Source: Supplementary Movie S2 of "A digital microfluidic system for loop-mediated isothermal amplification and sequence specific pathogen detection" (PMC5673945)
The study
The authors build a chip that moves 1 µL droplets over electrodes and heats them, and test it for detecting purified genomic DNA of the parasite Trypanosoma brucei by LAMP, a DNA amplification reaction run at constant temperature. No cells are filmed.

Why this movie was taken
It follows the reaction on the chip in real time. Left: fluorescence microscope images (GFP channel) of two reaction positions, labelled POS (sample with template DNA) and NTC (no-template control). Green is SYBR Green I, a dye that fluoresces when bound to double-stranded DNA. Right: a plot of fluorescence against time, with POS in green and NTC in white. Droplets sit in hexadecane oil in a sealed chamber held at about 67 °C. Images were recorded every 30 s (exposure 0.5 s) over 60 min; the plot's time axis runs 0 to 60 min. Scale bar 500 µm. The template amount in this movie is not stated, and the small green squares are not labelled. A dim background photograph of equipment is decoration.

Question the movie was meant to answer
How does SYBR Green I fluorescence in each droplet behave over the course of the on-chip reaction, with and without template DNA?

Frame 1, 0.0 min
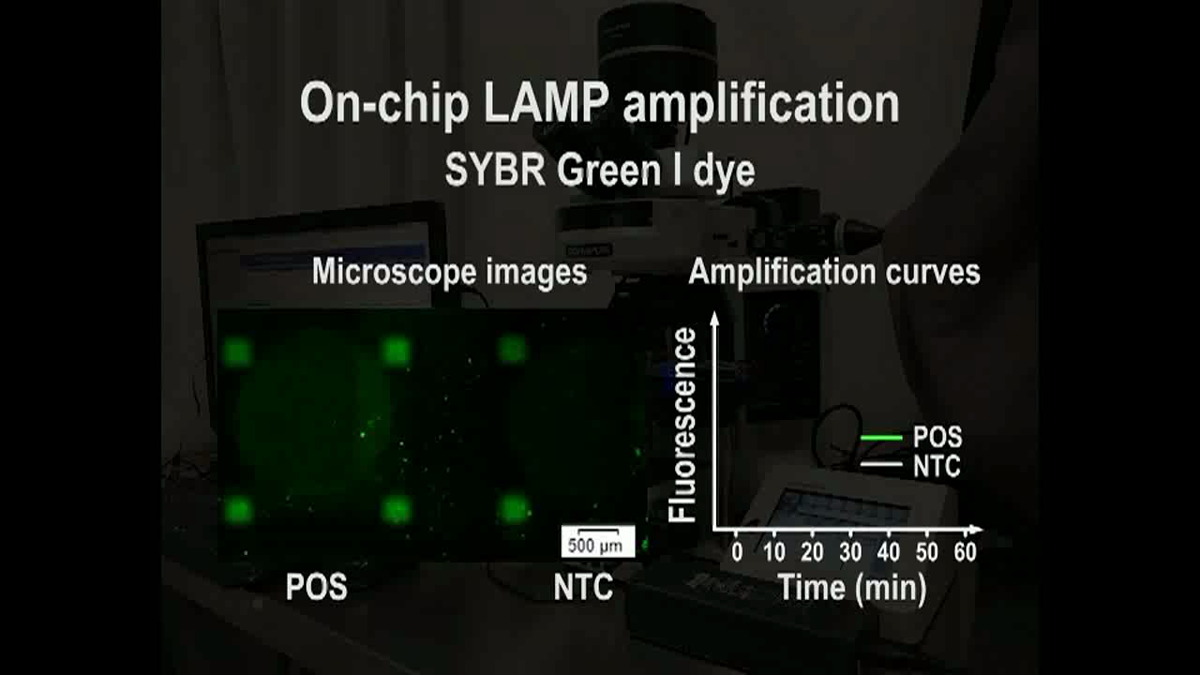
Two 1 µL droplets each hold a complete LAMP reaction under hexadecane, and only the POS droplet has been given *Trypanosoma brucei* genomic DNA. In LAMP generally, a strand-displacing polymerase works at one temperature, with no heat-melting cycles. Primers recognising several sites on the target build a dumbbell-shaped intermediate with looped ends, which then primes its own copying into long, repeated duplexes. SYBR Green I fluoresces strongly once bound to that double-stranded DNA, so it reports total duplex, whatever its sequence. The experiment asks whether duplex accumulates in POS and how long that takes, while NTC tests whether primers or contamination can produce the same signal without added template.

At the start, neither reaction has demonstrable product: POS glows only faintly across the droplet, NTC is dimmer still, and the plot holds no trace. The slight POS excess is probably not amplification; it could reflect uneven illumination, droplet position or background dye fluorescence, and the input DNA itself would probably add little. The brighter unlabelled squares lie at the corners of the reaction positions, outside the droplet glow, so they shouldn't be read as amplified DNA. One frame cannot show whether polymerase has begun copying below the detection limit.

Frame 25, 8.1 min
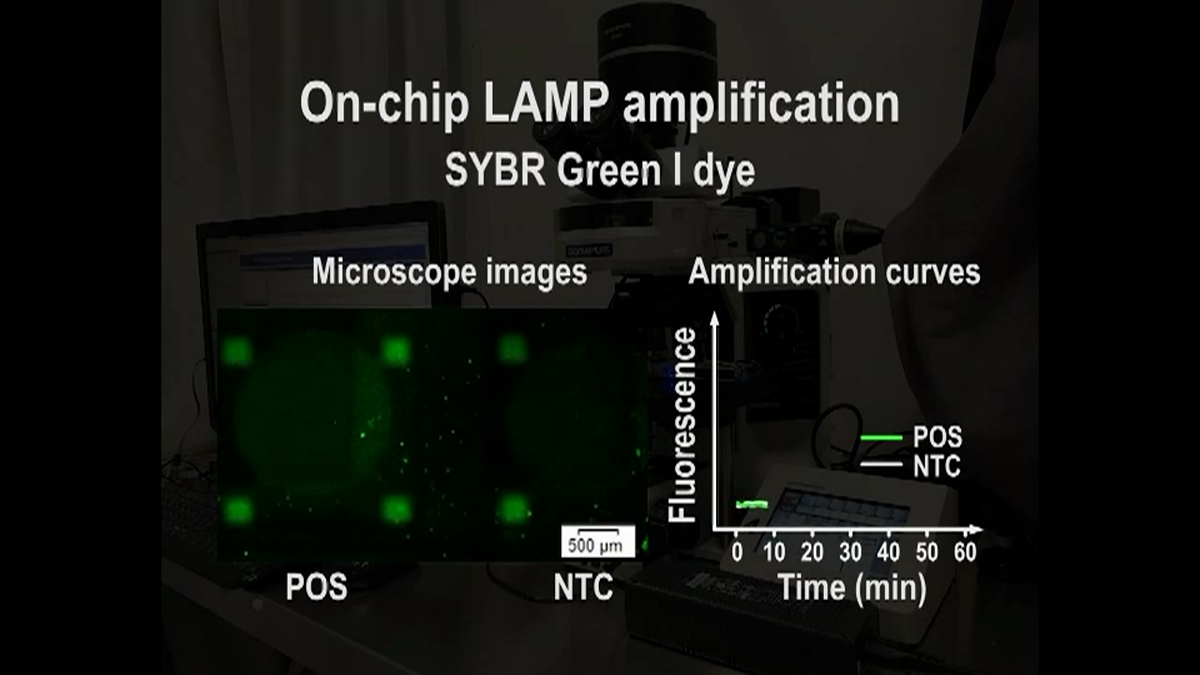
Both reactions are still in the lag phase: over the first eight minutes neither builds up enough duplex for SYBR Green I to register. The POS and NTC traces run flat and nearly on top of each other, and both droplets keep their faint, even glow.

A quiet signal does not mean an idle polymerase. In LAMP generally, primers must first invade the target and be extended and displaced to make the dumbbell intermediate. Even once that intermediate copies itself exponentially, the early products are too few to stand out from the dye background. POS is probably in this hidden stage, but slow initiation or no copying yet would look identical.

POS still looks brighter than NTC without that gap growing, which supports the earlier view that the excess is background. Since the traces nonetheless coincide, the plotted values have probably been baseline-corrected or normalised.

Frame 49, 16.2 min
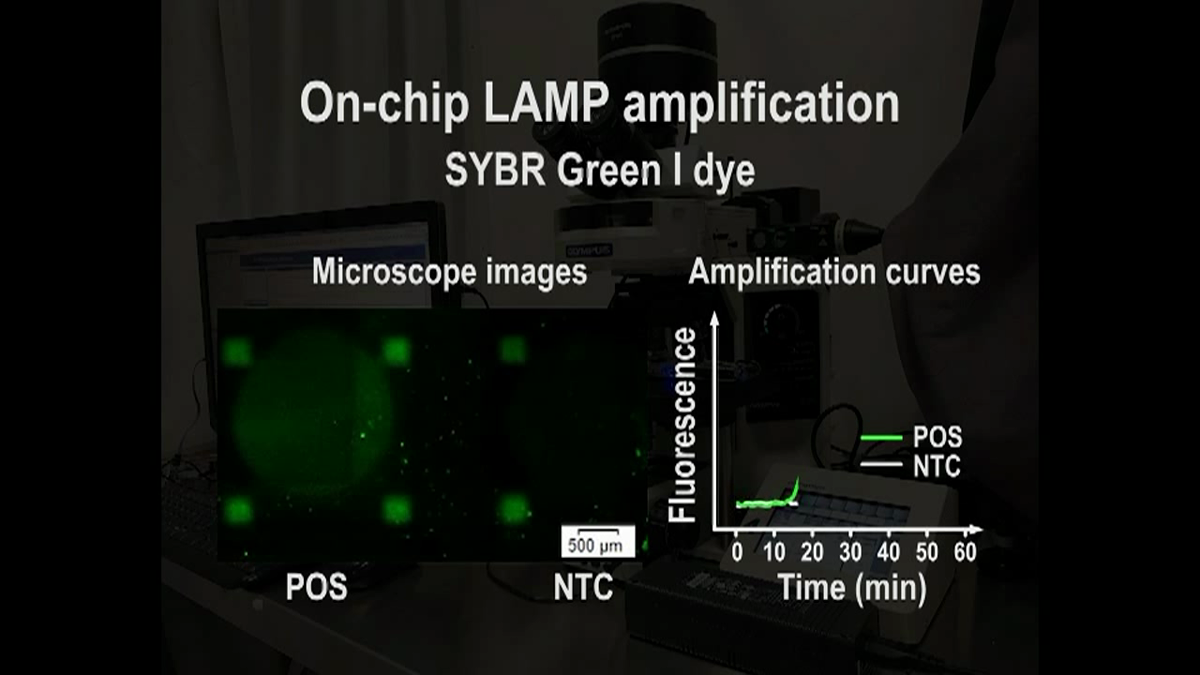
The POS reaction has left its lag phase: duplex DNA is now accumulating fast enough for SYBR Green I to show it. The POS trace stays flat until about 13 minutes, then bends upward ever more steeply, and the droplet brightens while NTC stays dark and flat. This upward curve fits products that prime their own copying, as LAMP dumbbells and their extended forms do. Copying probably began well before the visible rise, supporting the hidden stage suggested earlier.

The reaction does not start evenly. A tongue about 0.4 mm wide, reaching roughly 1 mm inward from the droplet edge that faces away from NTC, leads by 14.8 minutes. By now it has gained about three times as much signal as the rest, although it was no brighter before onset, so uneven light is an unlikely cause. More template there, earlier priming or a warmer patch could each explain the lead. The rest is also rising faintly, and long DNA diffuses too slowly to have crossed the droplet in this time, so it is probably amplifying its own template.

NTC has the same reagents, so dye or heating alone is an unlikely cause, and primer artefacts have produced no detectable signal so far. The dye still cannot identify the product's sequence.

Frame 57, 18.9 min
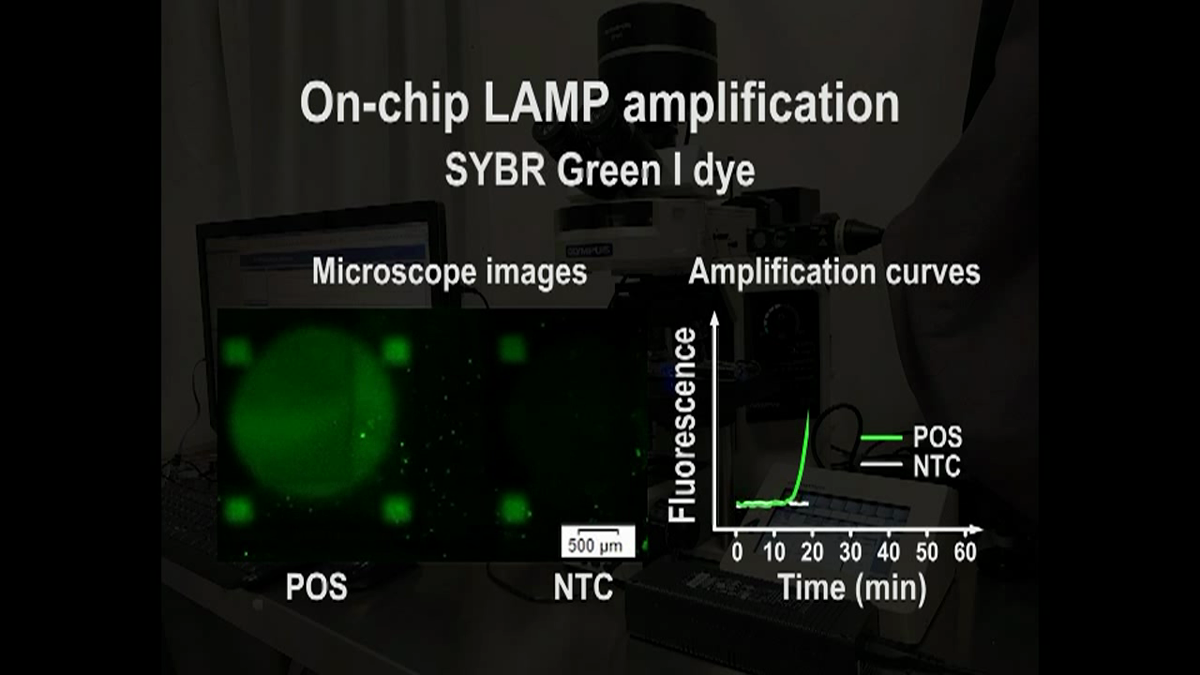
The POS reaction is now in its fastest visible stage of duplex accumulation. Its SYBR Green I signal above baseline rises about fourfold in under three minutes, while NTC stays flat and dark. The unlabelled corner squares barely change, so brighter illumination is an unlikely cause.

The whole droplet is now brightening, but the tongue that led at onset is still ahead, with about 1.6 times the gain of the rest, down from threefold. It has hardly widened, so the remainder is catching up by its own synthesis rather than being invaded by a spreading front. Lasting contrast at this scale also argues against vigorous mixing by flow. The sharp straight boundary on the side toward NTC is different: it was there before amplification and probably reflects the chip beneath.

The climb has become steep and nearly straight, rather than bending upward as it did at onset. Adding together regions at different stages would straighten the droplet's curve. If dye signal tracks DNA, growing templates may also have begun to occupy most of the polymerase or to draw down primers; models of LAMP limited by primer supply give an S-shaped curve with such a middle section (PMC9138685). Limited free dye could flatten it similarly. There is no plateau yet.

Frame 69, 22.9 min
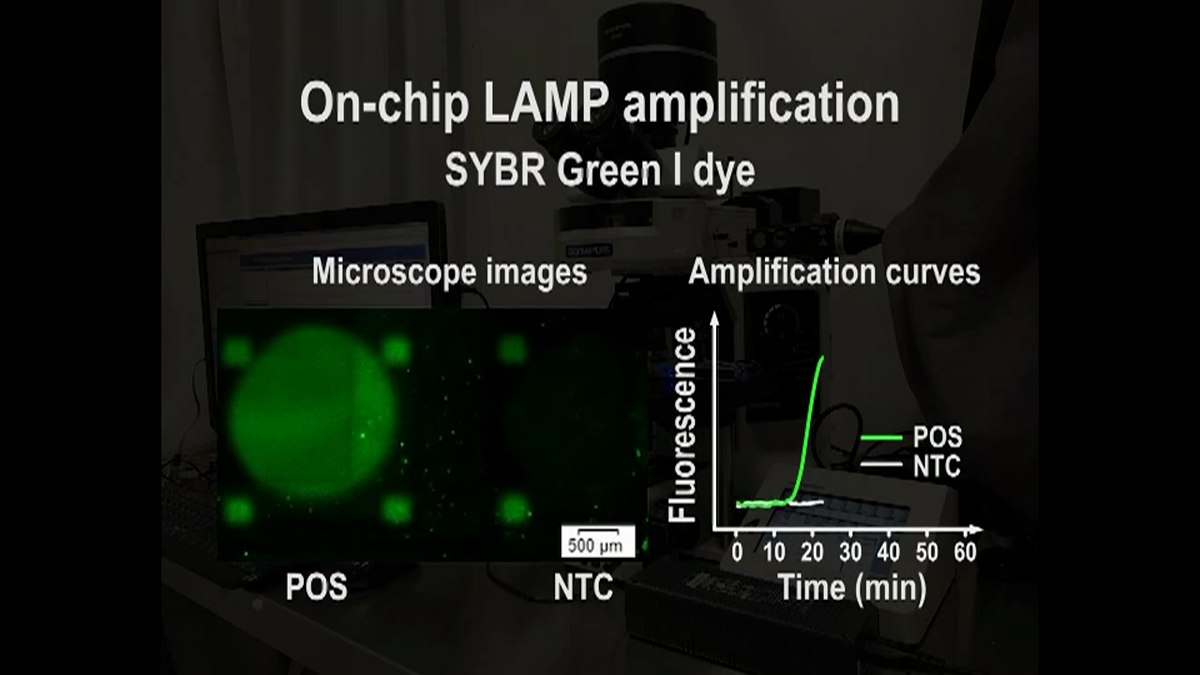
The POS reaction has passed its fastest stage and is starting to saturate. Its SYBR Green I signal above baseline grows about 1.7-fold in these four minutes, but the slope begins to fall at about 20 minutes and the trace has clearly bent over by 21-22 minutes. Duplex is probably still accumulating, but each minute now adds less signal.

Saturation is staggered inside the droplet. In the last two minutes the tongue that led at onset gains only about 8%, while the rest gains about 16%, so its lead narrows to roughly 1.3-fold. The rounded shoulder of the trace therefore partly averages regions finishing at different times. Within each region something is becoming limiting, such as nucleotides, primers or enzyme activity. In LAMP generally, released pyrophosphate also binds magnesium, which the polymerase needs. Shortage of free dye could bend the trace even while synthesis continues, and the signal cannot separate these causes.

The glow stays confined to the POS droplet, as expected for DNA, which does not dissolve in hexadecane. NTC remains dark, and its trace shifts no more than its earlier wobble, so no detectable duplex has formed without added template.

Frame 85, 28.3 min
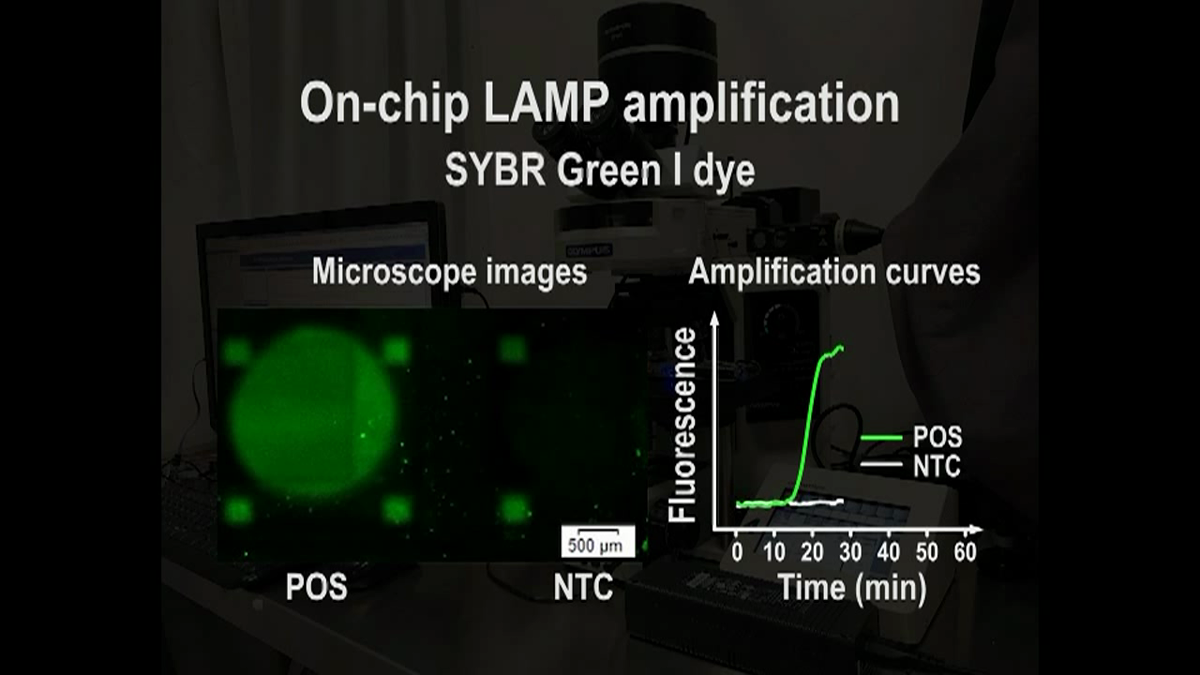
The POS reaction has reached its plateau: net duplex build-up, as SYBR Green I reports it, has nearly stopped. Its signal above baseline gains only about 7% in more than five minutes. The trace levels off at about 24 minutes, roughly ten minutes after the visible rise began. The small uptick around 25-27 minutes is too slight to count as renewed fast synthesis.

The droplet is also becoming more even: the lead of the early tongue shrinks from about 1.27-fold to 1.19-fold. Slower regions are probably finishing, and products may be starting to spread. The signal holds rather than falls, so the product probably stays double-stranded and dye-bound at about 67 °C. Exhausted reagents, a failing polymerase or saturated dye remain possible causes of the levelling. In such reactions generally, plateau height mainly reflects that limit, whereas onset time carries more information about starting template.

NTC has now gone about twice as long as POS needed to rise, yet stays dark and flat apart from small wobble. Rapid primer artefacts or contamination therefore become less likely explanations for the POS signal, though a later false rise remains possible.

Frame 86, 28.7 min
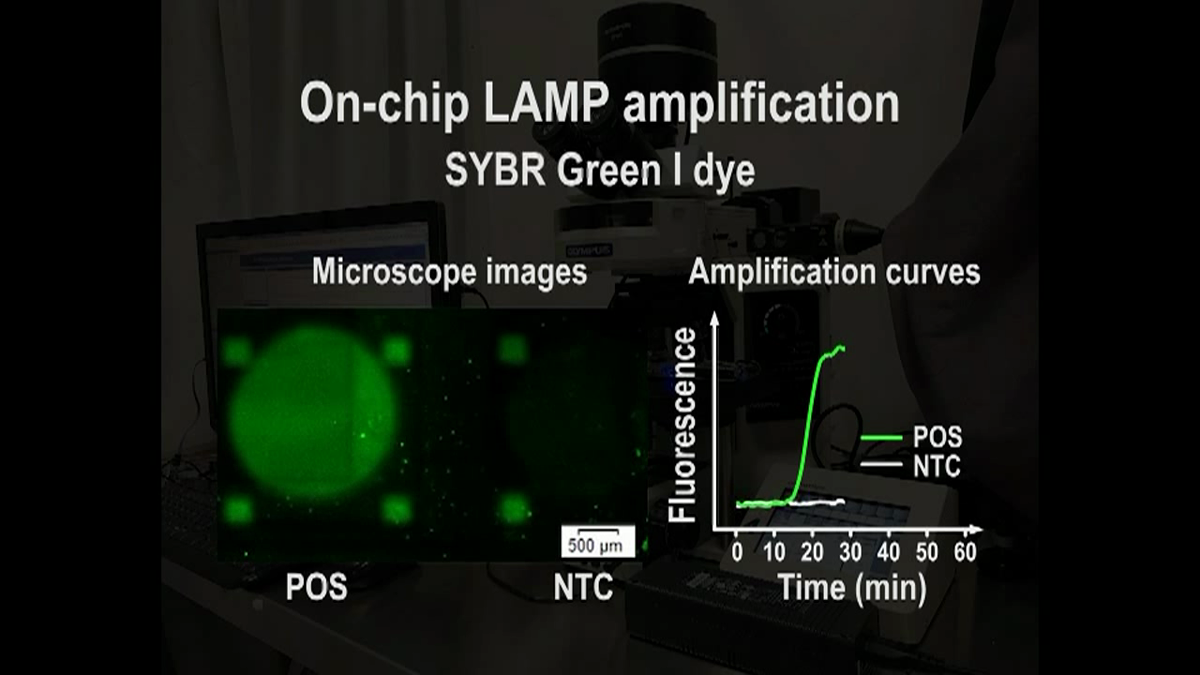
The POS reaction stays on its plateau, with no measurable net gain or loss of duplex over this interval of less than half a minute, about one camera exposure. Its trace ends at nearly the same height, and the product probably remains double-stranded and dye-bound. So short a wait cannot show whether the polymerase has stopped or is still working while the dye is saturated.

Everything in the image brightens at once, however: POS, the NTC droplet, the oil and the corner squares, which gain about 8%. DNA synthesis inside one droplet cannot do that, and the plotted values hardly move, so this is a change in illumination, recording or display. It explains why the NTC droplet is easier to make out, without any amplification there.

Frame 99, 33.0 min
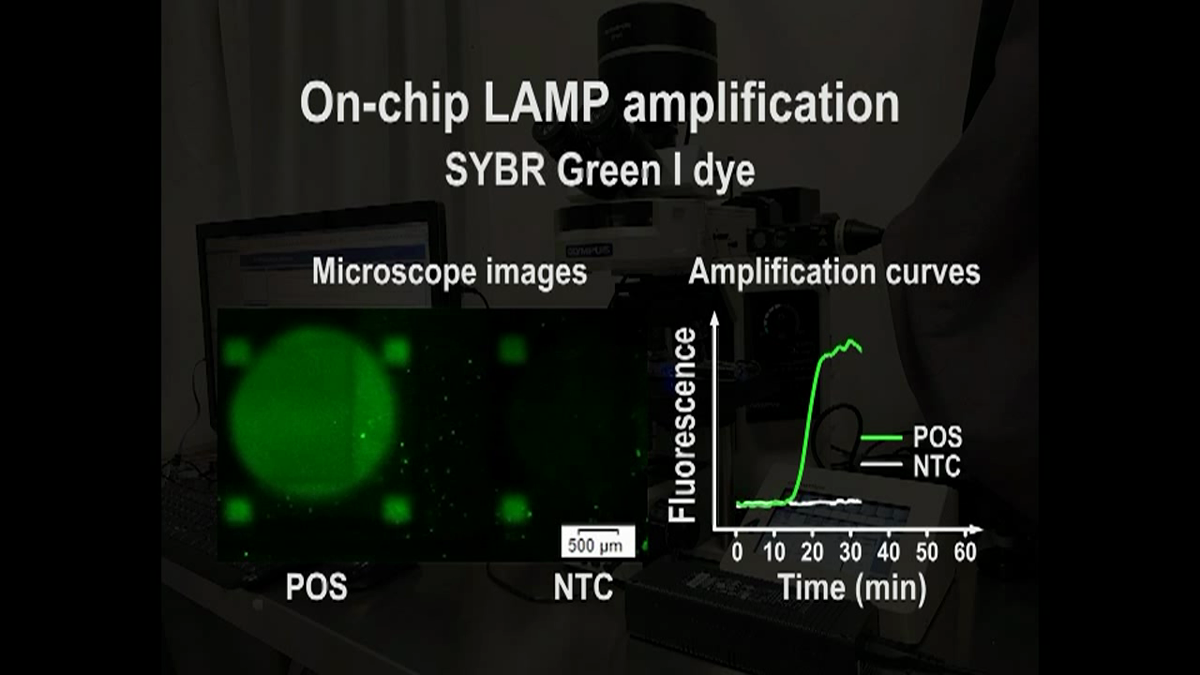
The POS reaction remains on its plateau, with no sustained net gain or loss of duplex. Its SYBR Green I signal creeps up to a small peak at about 30 minutes, then slips back by 33 minutes to slightly below where this interval began. The swing is only about 5% of the rise, and the droplet still glows throughout, so most of the product probably remains double-stranded and dye-bound.

The dip does not show that DNA is being lost. The corner squares, which lie outside the droplets, dim by about 7% over the same interval, and NTC dims too. Lamp, focus or camera drift is therefore a better explanation than dye bleaching or heater drift in POS alone. Meanwhile the early tongue's lead shrinks again, to about 1.14-fold, so the product is becoming more evenly distributed.

NTC stays dark and flat on the plot nearly 20 minutes after POS began to rise, with no sign of false amplification.

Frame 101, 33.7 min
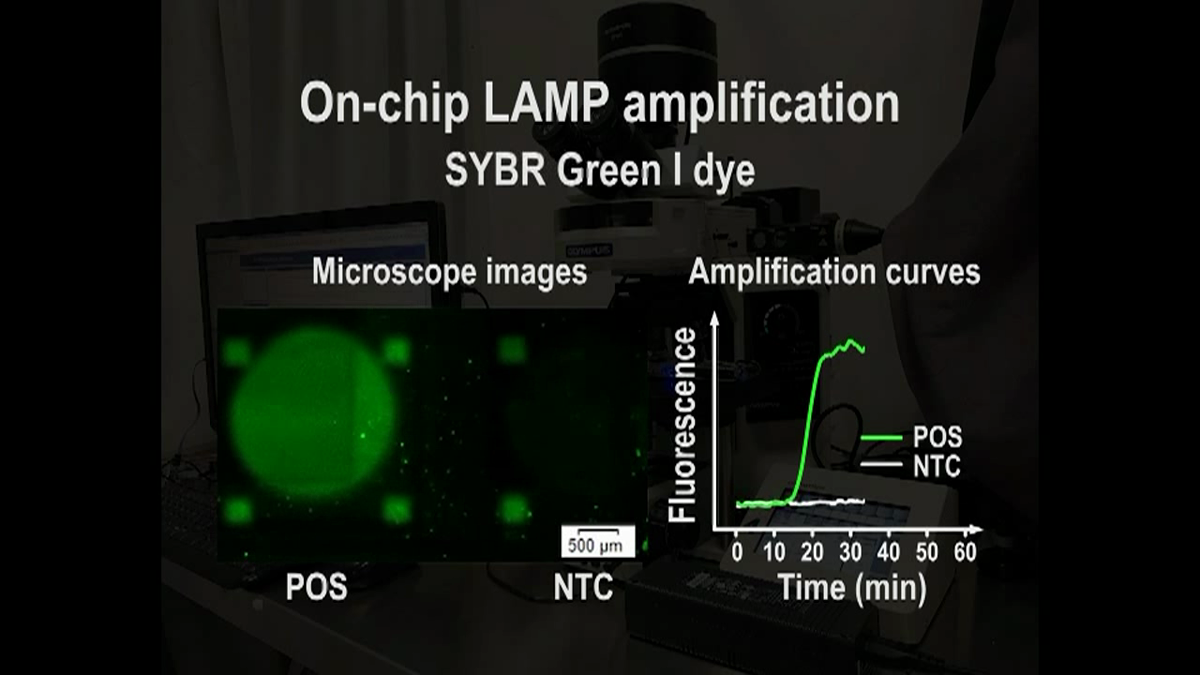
The POS reaction stays on its plateau, with no sustained change in duplex over these 40 seconds. The decline seen up to 33 minutes has stopped, and the SYBR Green I trace is level to within about 1% of the total rise. In the images POS brightens by about 2%, but the corner squares outside the droplets brighten by the same fraction, so the small change is in the imaging rather than the DNA.

The POS droplet keeps its glow throughout, so its product probably remains double-stranded and dye-bound. NTC stays dark and its trace flat, so primers and reagents without added template have still produced no detectable duplex.

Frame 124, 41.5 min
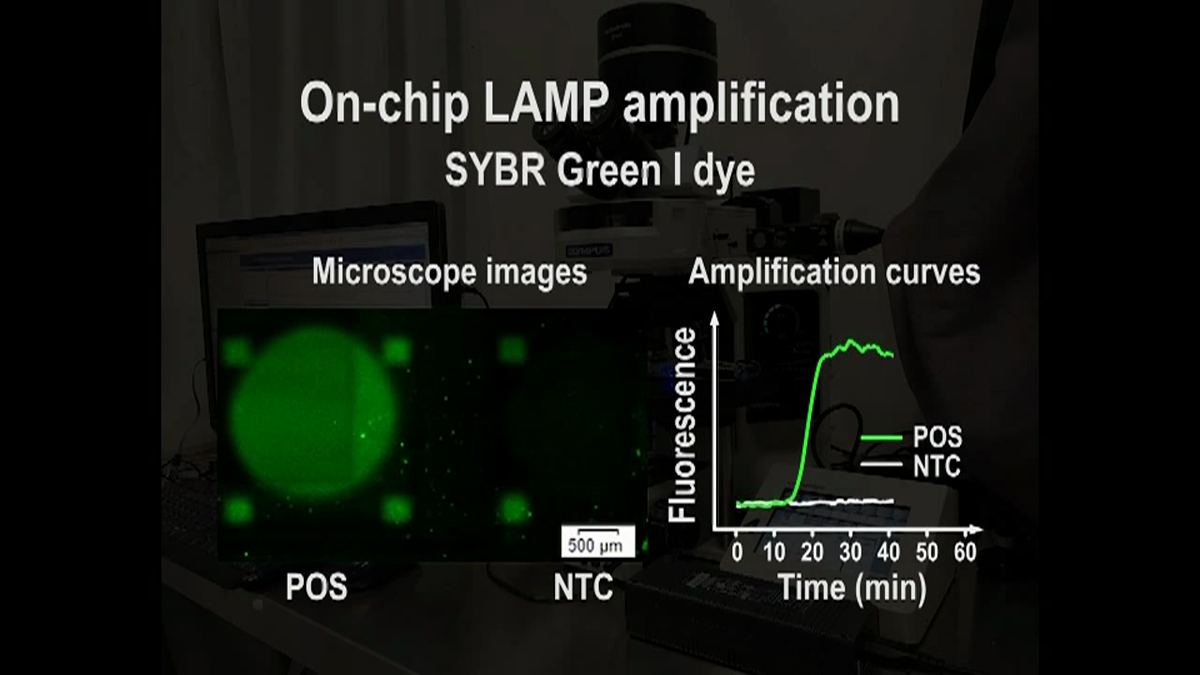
The POS reaction holds its plateau, and no further duplex build-up is detectable. Its SYBR Green I trace rises slightly to about 36 minutes, then drops by 38 minutes and stays low, ending about 4% of the total rise below where this interval began. That is about 8% below the 30-minute peak, yet close to the level at which the plateau first formed.

The drop is not evidence of bleaching or DNA breakdown in the droplet, because the corner squares outside it dim by about 4% at the same time. Shared drift of lamp, focus or camera explains most of it. Breakdown is also unlikely because Bst-type polymerases commonly used for LAMP lack 3'-5' exonuclease activity (PMC7144905), and the whole POS droplet still glows.

NTC stays dark and flat about 27 minutes after POS began to rise, so still no duplex is detectable without added template.

